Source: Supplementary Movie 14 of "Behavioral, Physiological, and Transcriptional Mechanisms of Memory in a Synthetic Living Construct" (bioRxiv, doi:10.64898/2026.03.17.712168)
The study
The authors work with basal Xenobots, roughly spherical, self-propelled bodies that form from ectodermal explants ("animal caps") of Xenopus laevis embryos, with no sculpting, scaffold or genetic editing. Multiciliated cells on their surface drive fluid flow. The authors expose mature (day 7) Xenobots to chemical stimuli and study how they respond.

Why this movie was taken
To view the fluid flow around a Xenobot before and after ATP (250 µM final in the methods). Left panel, "- ATP": before; right panel, "+ ATP": after. The large round body in each panel is the Xenobot. It sits in a glass depression slide in medium with fine carmine dye particles, filmed on a dissecting microscope at 33 frames per second. The recordings were processed with Flowtrace, which turns particle movement over successive frames into streaks; white streaks on black are tracer-particle tracks, not fluorescence. No clock or scale bar is visible; the time after ATP addition and the playback speed are not given.

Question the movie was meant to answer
Does ATP alter the Xenobot's movement or the pattern of fluid flow around it, and if so how?

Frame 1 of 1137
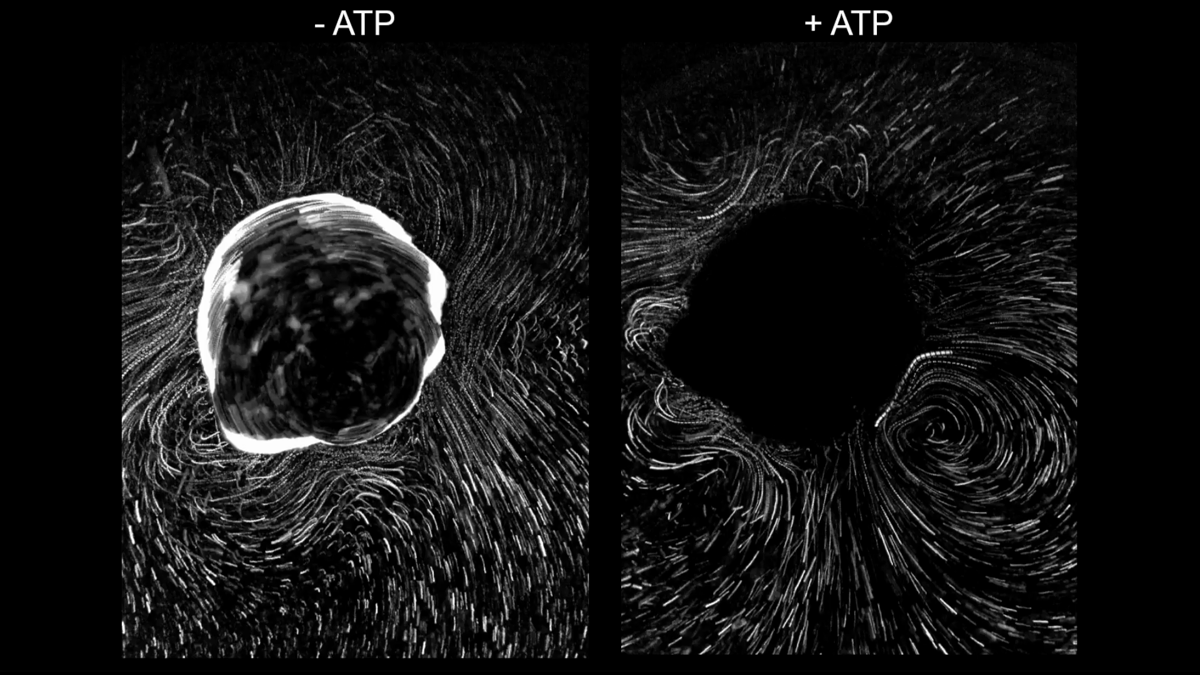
A basal Xenobot is a ball of frog embryonic ectoderm whose surface carries multiciliated cells. In Xenopus epidermis, these cells sit among mucus-secreting cells and ionocytes, and each beats many motile cilia to push fluid along the surface. At this scale viscosity dominates, so the body moves only while ciliary thrust is unbalanced: a net force makes it swim, a net torque makes it spin. Extracellular ATP, which damaged cells release, acts on purinergic receptors; in other ciliated epithelia it raises calcium and often speeds beating. The experiment asks whether it changes the Xenobot's movement or pumping.

Before ATP, the Xenobot is moving, and probably rotating: its surface features are drawn into concentric arcs and its edge is bright, while curved tracer tracks show that its cilia are driving the surrounding fluid. With ATP, the body is black and featureless, which suggests it barely moved over the streak interval, since tracing of this kind seems to leave still objects dark. Its cilia are nevertheless still pumping, because a large vortex stands against one flank, smaller recirculating loops lie on the opposite side, and tracks fan out between them. Whether thrust has become balanced or the body is stuck to the glass cannot be told from one frame, nor can flow direction or beat frequency.

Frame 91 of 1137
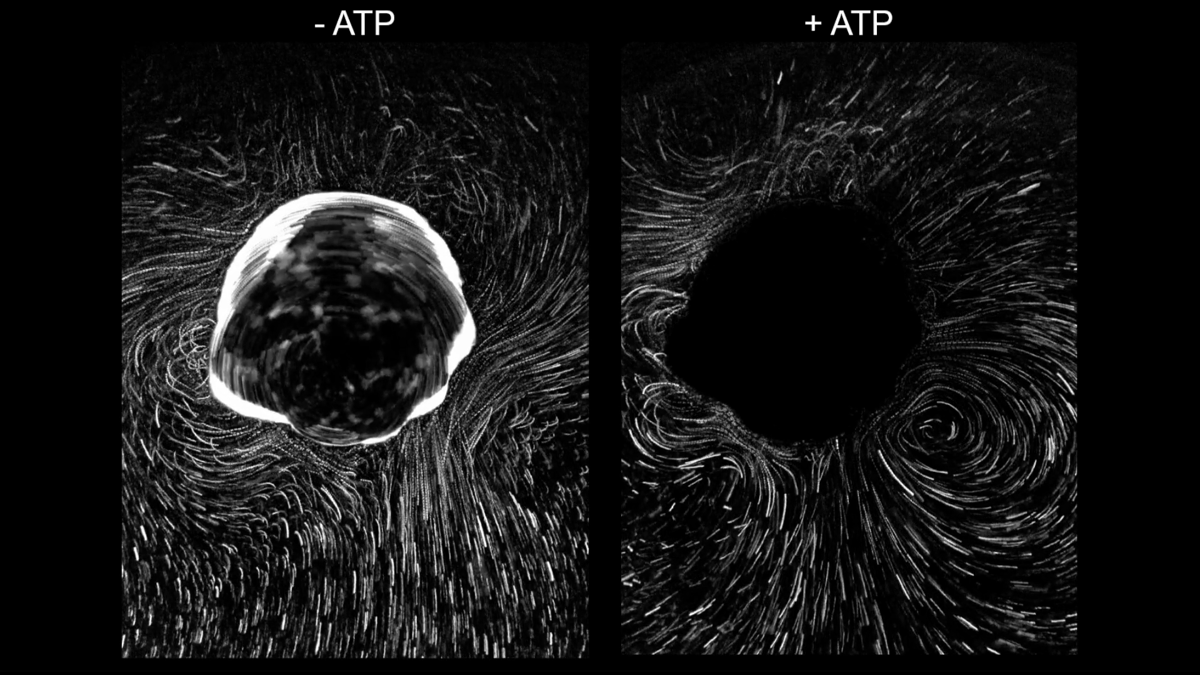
Before ATP, the Xenobot is spinning clockwise: its surface bulges have swung around by roughly 20 degrees, the lower left one climbing its flank as the right one descends. The body also shifts slightly rightward, and its surface arcs centre toward its lower end, so it combines spin with a small drift. Unbalanced ciliary thrust would do this, though drag where it touches the glass could also move the pivot off centre. A tight eddy travels around with the lower left bulge, suggesting that local groups of ciliated cells, or the bulge itself, shape the flow and carry it along.

With ATP, the body holds position and orientation and the large vortex stays anchored beside it, strengthening the case that locomotion has stopped while cilia keep pumping. Flow direction is now readable: one bright particle's track shortens from its outer end, showing fluid drawn toward the right flank, then swept down along the body. This steady circulation does not reveal whether ATP rebalanced the thrust or the body is stuck.

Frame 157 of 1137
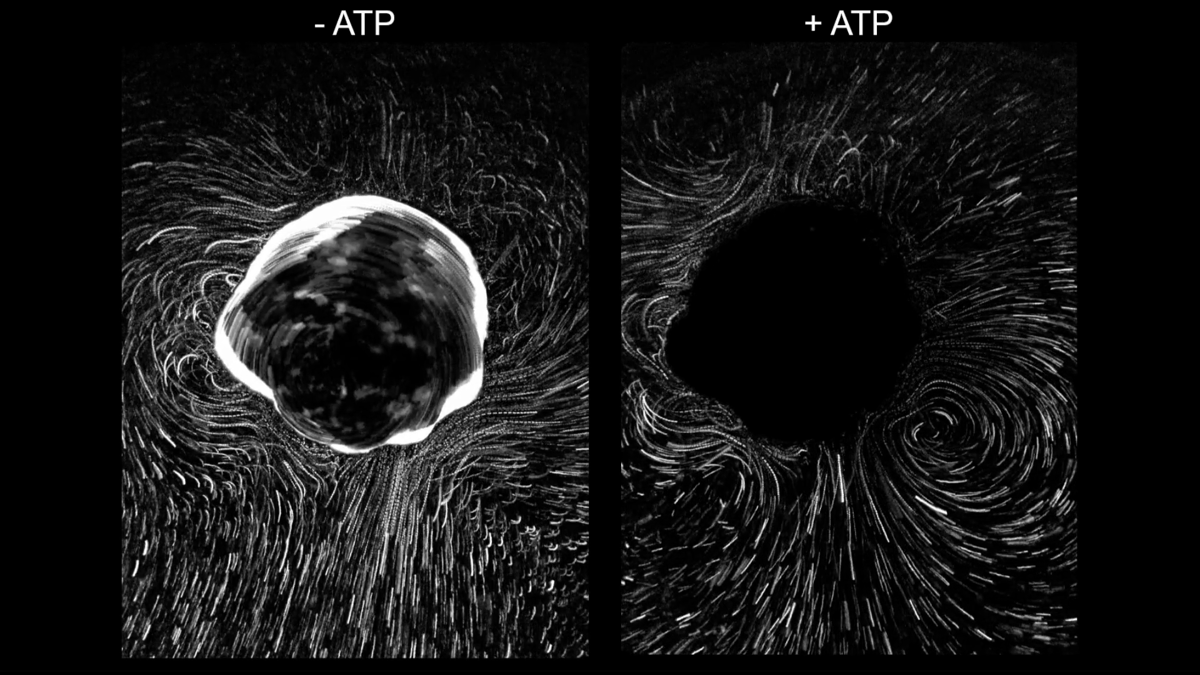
Before ATP, the Xenobot keeps spinning clockwise, turning roughly another 20 degrees and drifting slightly further right. Its left bulge climbs steadily to mid-flank while its right bulge descends, so the cilia appear to supply a lasting torque rather than brief kicks. The flow turns too: the column of tracks beneath the body shifts in the direction of the spin, and hooked tracks now appear off the lower right, where fluid probably changes direction as the pattern sweeps past. This fits a flow map set largely by where ciliated cells lie and how their beating is oriented. The eddy follows the left bulge less neatly than I suggested earlier, because loops now lie on both sides of its tip.

With ATP, the body still neither turns nor travels, and its main vortex keeps the same centre. Only the smaller loops on the opposite flank vary slightly. Pumping therefore persists in a fixed pattern, but whether balanced thrust or adhesion holds the body remains unresolved.

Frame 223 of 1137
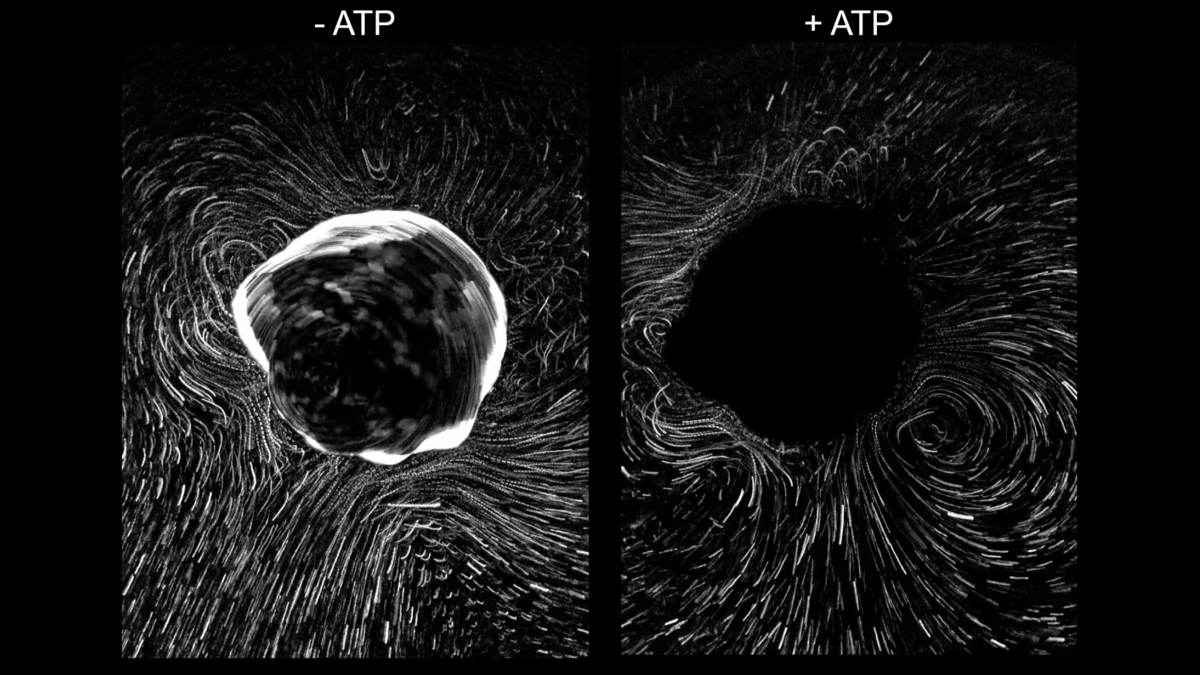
Before ATP, the Xenobot keeps turning clockwise at a fairly steady rate, about another 20 degrees, and its path now looks more like a pivot than a spin plus separate drift, as I described earlier. The centre of the surface arcs stays almost in place near the lower left of the body, while the body swings around it, moving right and now slightly down. Cilia fixed in an uneven pattern would produce this: their net push turns with the body, so it travels in a small circle. A contact point on the glass could do the same.

The surrounding flow keeps reorganising with the turn. The paired loops beside the left bulge give way to one eddy above its tip, and the hooked tracks spread beneath the body as the outflow column tilts.

With ATP, the body stays still and the main vortex keeps its centre. The loops on the opposite flank change slightly, so pumping continues without locomotion.

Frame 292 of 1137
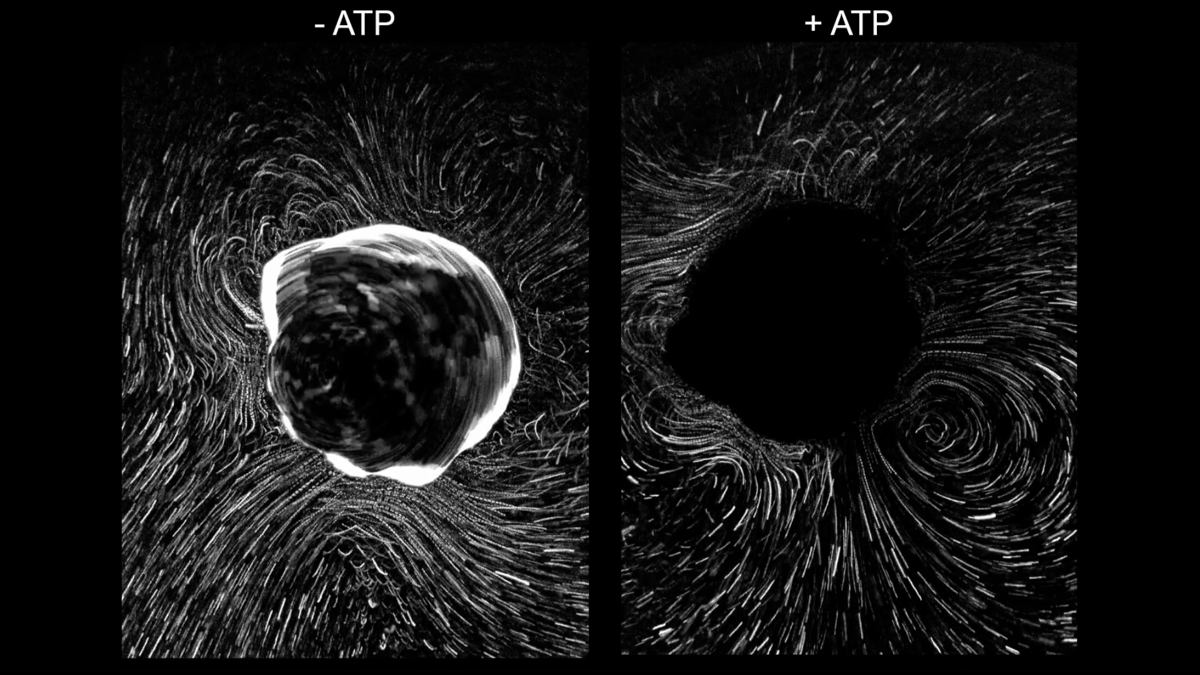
Before ATP, the Xenobot continues its steady clockwise turn, about another 20 degrees, and the pivot reading gets stronger. The centre of the surface arcs stays almost fixed, while the left and right bulges each swing around it and keep nearly the same distance from it. The body is therefore turning as one rigid unit about an off-centre point, with no sign that ciliary torque is fading. Uneven thrust or a contact with the glass would still both fit.

The eddy climbs with the left bulge onto the upper flank, and the zone of hooked tracks beneath the body shifts leftward, again in the direction of the spin. One bright particle below the body also travels leftward, the way the nearby surface is moving, so the turning body may drag fluid along as well as pump it.

With ATP, body and main vortex remain in place. Only the small loops on the opposite flank rearrange, so pumping is sustained without locomotion.

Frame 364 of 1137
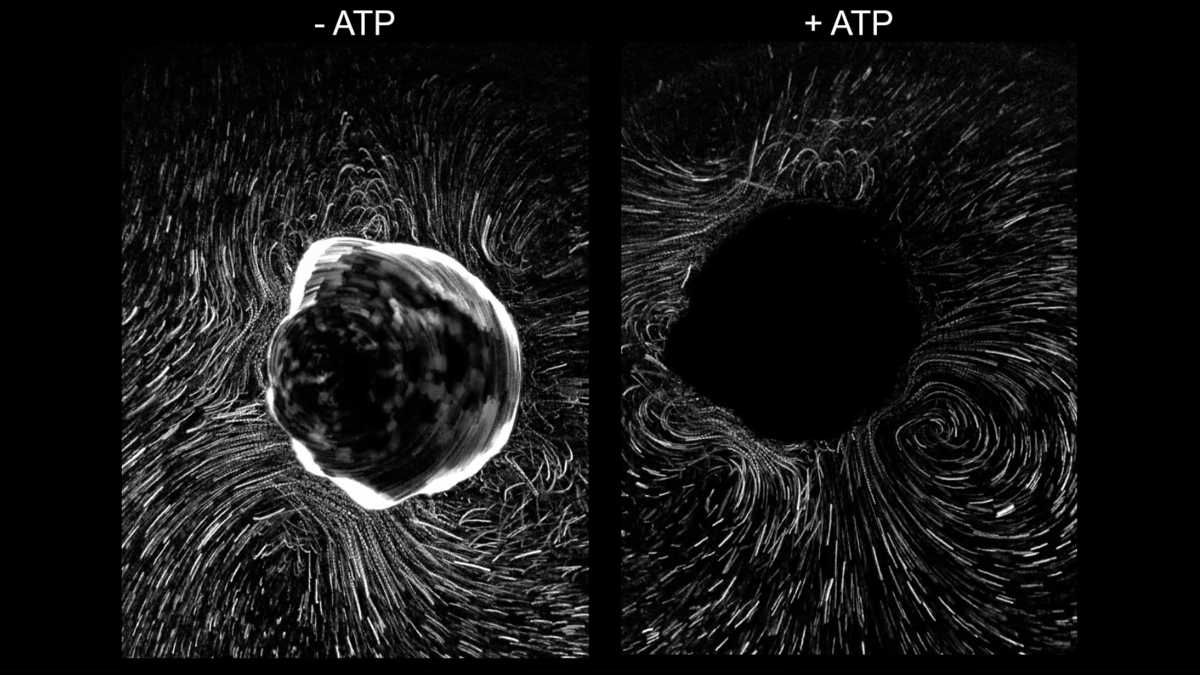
Before ATP, the Xenobot turns clockwise about another 20 degrees around the same off-centre point. Its upper left bulge reaches the top of the body and its lower bulge swings left, at an even pace, so ciliary torque still shows no sign of fading.

The flow pattern turns with it. Nested arches of tracks now sit above the upper bulge. The bundle of tracks that fans out below the lower bulge carries fluid up toward the body, where it turns along the surface and leaves past the left flank. Inflow that reached the right flank early in the movie now arrives from below, and outflow that ran downward now runs left, as expected if one pumping layout is carried round. Hooked tracks lie on both sides, where particles probably change course as the pattern sweeps past.

With ATP, the body stays still, and tracers keep tracing closed loops around an unmoved vortex centre, while smaller loops nearby shift slightly. Much of the apparent difference in flow could therefore come from the body stopping, which lets eddies stand in one place, rather than from a new arrangement of ciliary beating.

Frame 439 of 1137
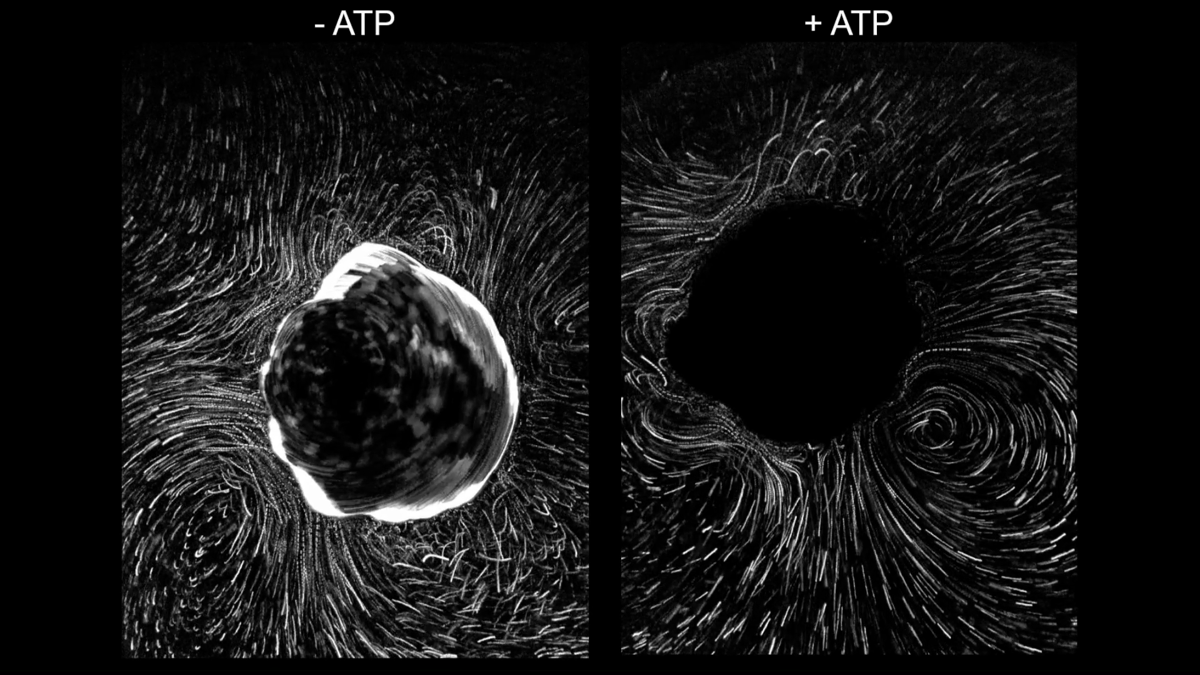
Before ATP, the Xenobot's cilia keep up their torque, turning the body clockwise about another 20 degrees around nearly the same off-centre point. Its upper bulge passes over the top while its lower bulge swings left.

The informative change is in the fluid: a broad eddy now stands off the lower left flank, its centre having moved leftward with the turn. A bundle of tracks, along which fluid climbs toward the body, separates it from the hooked, tangled tracks behind the lower bulge. Tracks curve around a clear centre on the leading side, while the hooks now lie mainly on the trailing side. Large-scale recirculation therefore exists before ATP, so the vortex after ATP need not reflect newly arranged beating.

With ATP, the body remains still and its main vortex stays anchored. A few tracers come down from above the body, skirt the upper left flank and leave outward, so pumping persists there too.

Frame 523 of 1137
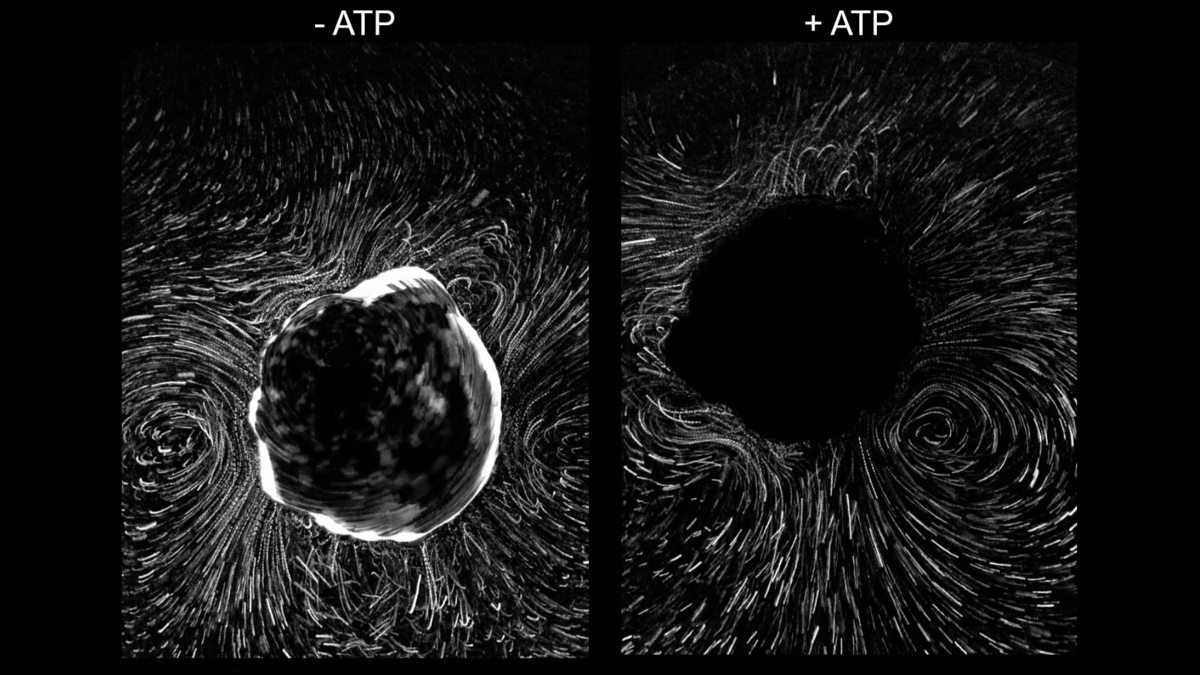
Before ATP, the Xenobot's ciliary torque turns the body clockwise by roughly another 20 degrees, and the body swings down and leftward around a nearly fixed, off-centre point. It has gone from moving right, to down, to leftward, as expected if its net push turns with it, though a contact on the glass would also fit.

The left eddy has swept up to mid-flank and tightened into clear closed loops, while a second recirculation now stands off the right flank. Fluid rises from below beside both flanks, then bends away to the left on one side and to the right on the other, so the two circulations turn in opposite senses. On the right, this flow runs against the descending body surface, so cilia must be pumping it; drag from the turning body would carry fluid the other way. Strong, closed eddies therefore do not require ATP.

With ATP, the body and main vortex stay put. A bright particle beside the upper left flank moves outward, as do its neighbours, so fluid leaves there while the right flank draws it in. Pumping continues, but the cause of the immobility remains unresolved.

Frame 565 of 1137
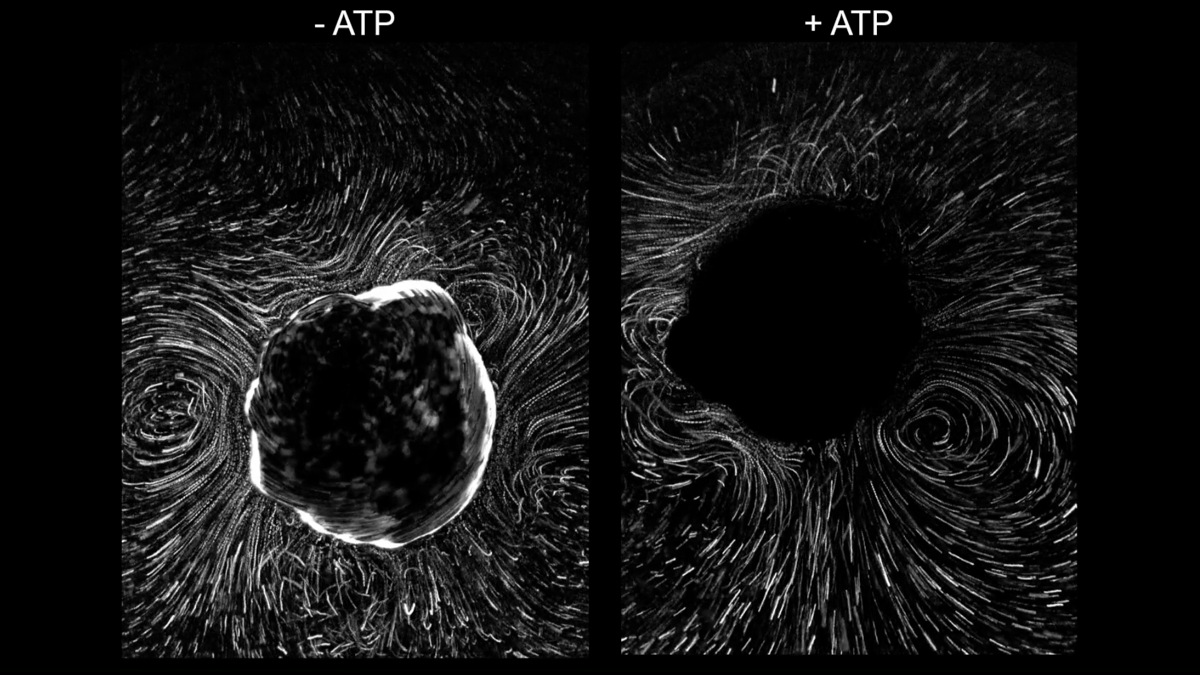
Before ATP, the Xenobot keeps turning clockwise, by roughly another 10 degrees in this shorter interval, while the whole body slides left and slightly down, but it is slowing. It now turns about 0.2 degrees per frame, down from a little over 0.3 through most of the turn, and its narrower bright edge and shorter surface arcs agree. Ciliary torque may be fading, or drag against the glass may have risen; the movie does not say which.

The two flank eddies shift in opposite senses: the left one climbs outward as the right one descends. A smaller loop stays tucked beside the upper right bulge as that bulge turns. This strengthens the view that the eddies belong to one flow pattern, set by where the cilia lie and carried round with the body.

With ATP, the body and main vortex remain fixed. Tracers loop more widely around the left bulge, and those above the body switch from tight hooks to open, crossing arcs. Local flow therefore fluctuates while the large circulation persists, and balanced thrust and adhesion both remain possible.

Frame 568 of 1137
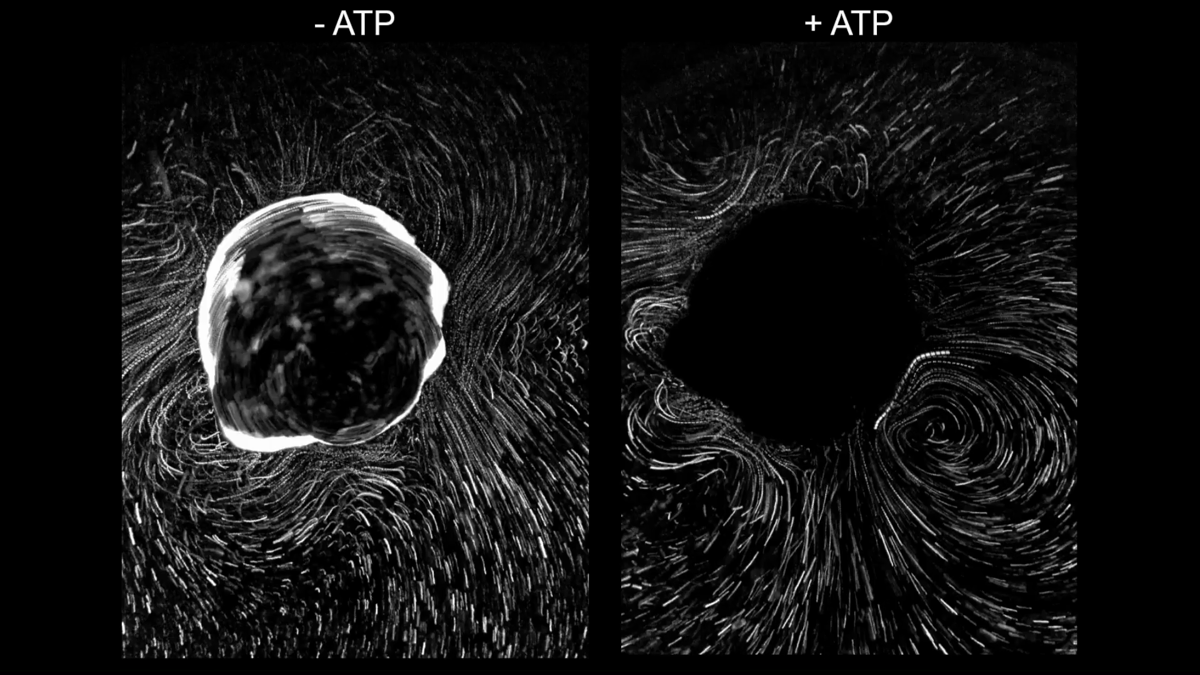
The Xenobot did not do anything new here. Before ATP, the body leaps up and leftward and changes orientation between neighbouring frames, and the tracks change at the same instant with and without ATP, far too abruptly for cilia moving a body through viscous fluid. The recording has almost certainly restarted: the bulges lie lower left and right again, as in the opening notes, about halfway through the file. What follows is probably a replay, not independent evidence.

The jump does set start beside end. Before ATP, the lower left bulge was carried to the upper right, more than 150 degrees by my earlier estimates, and an eddy lies beside it both times, supporting a flow map carried with the body. The wider bright edge and longer surface arcs now also strengthen the hint of slower movement late in the clip. With ATP, the main vortex has the same centre at both ends, so its fixed circulation lasted throughout, while smaller loops varied.

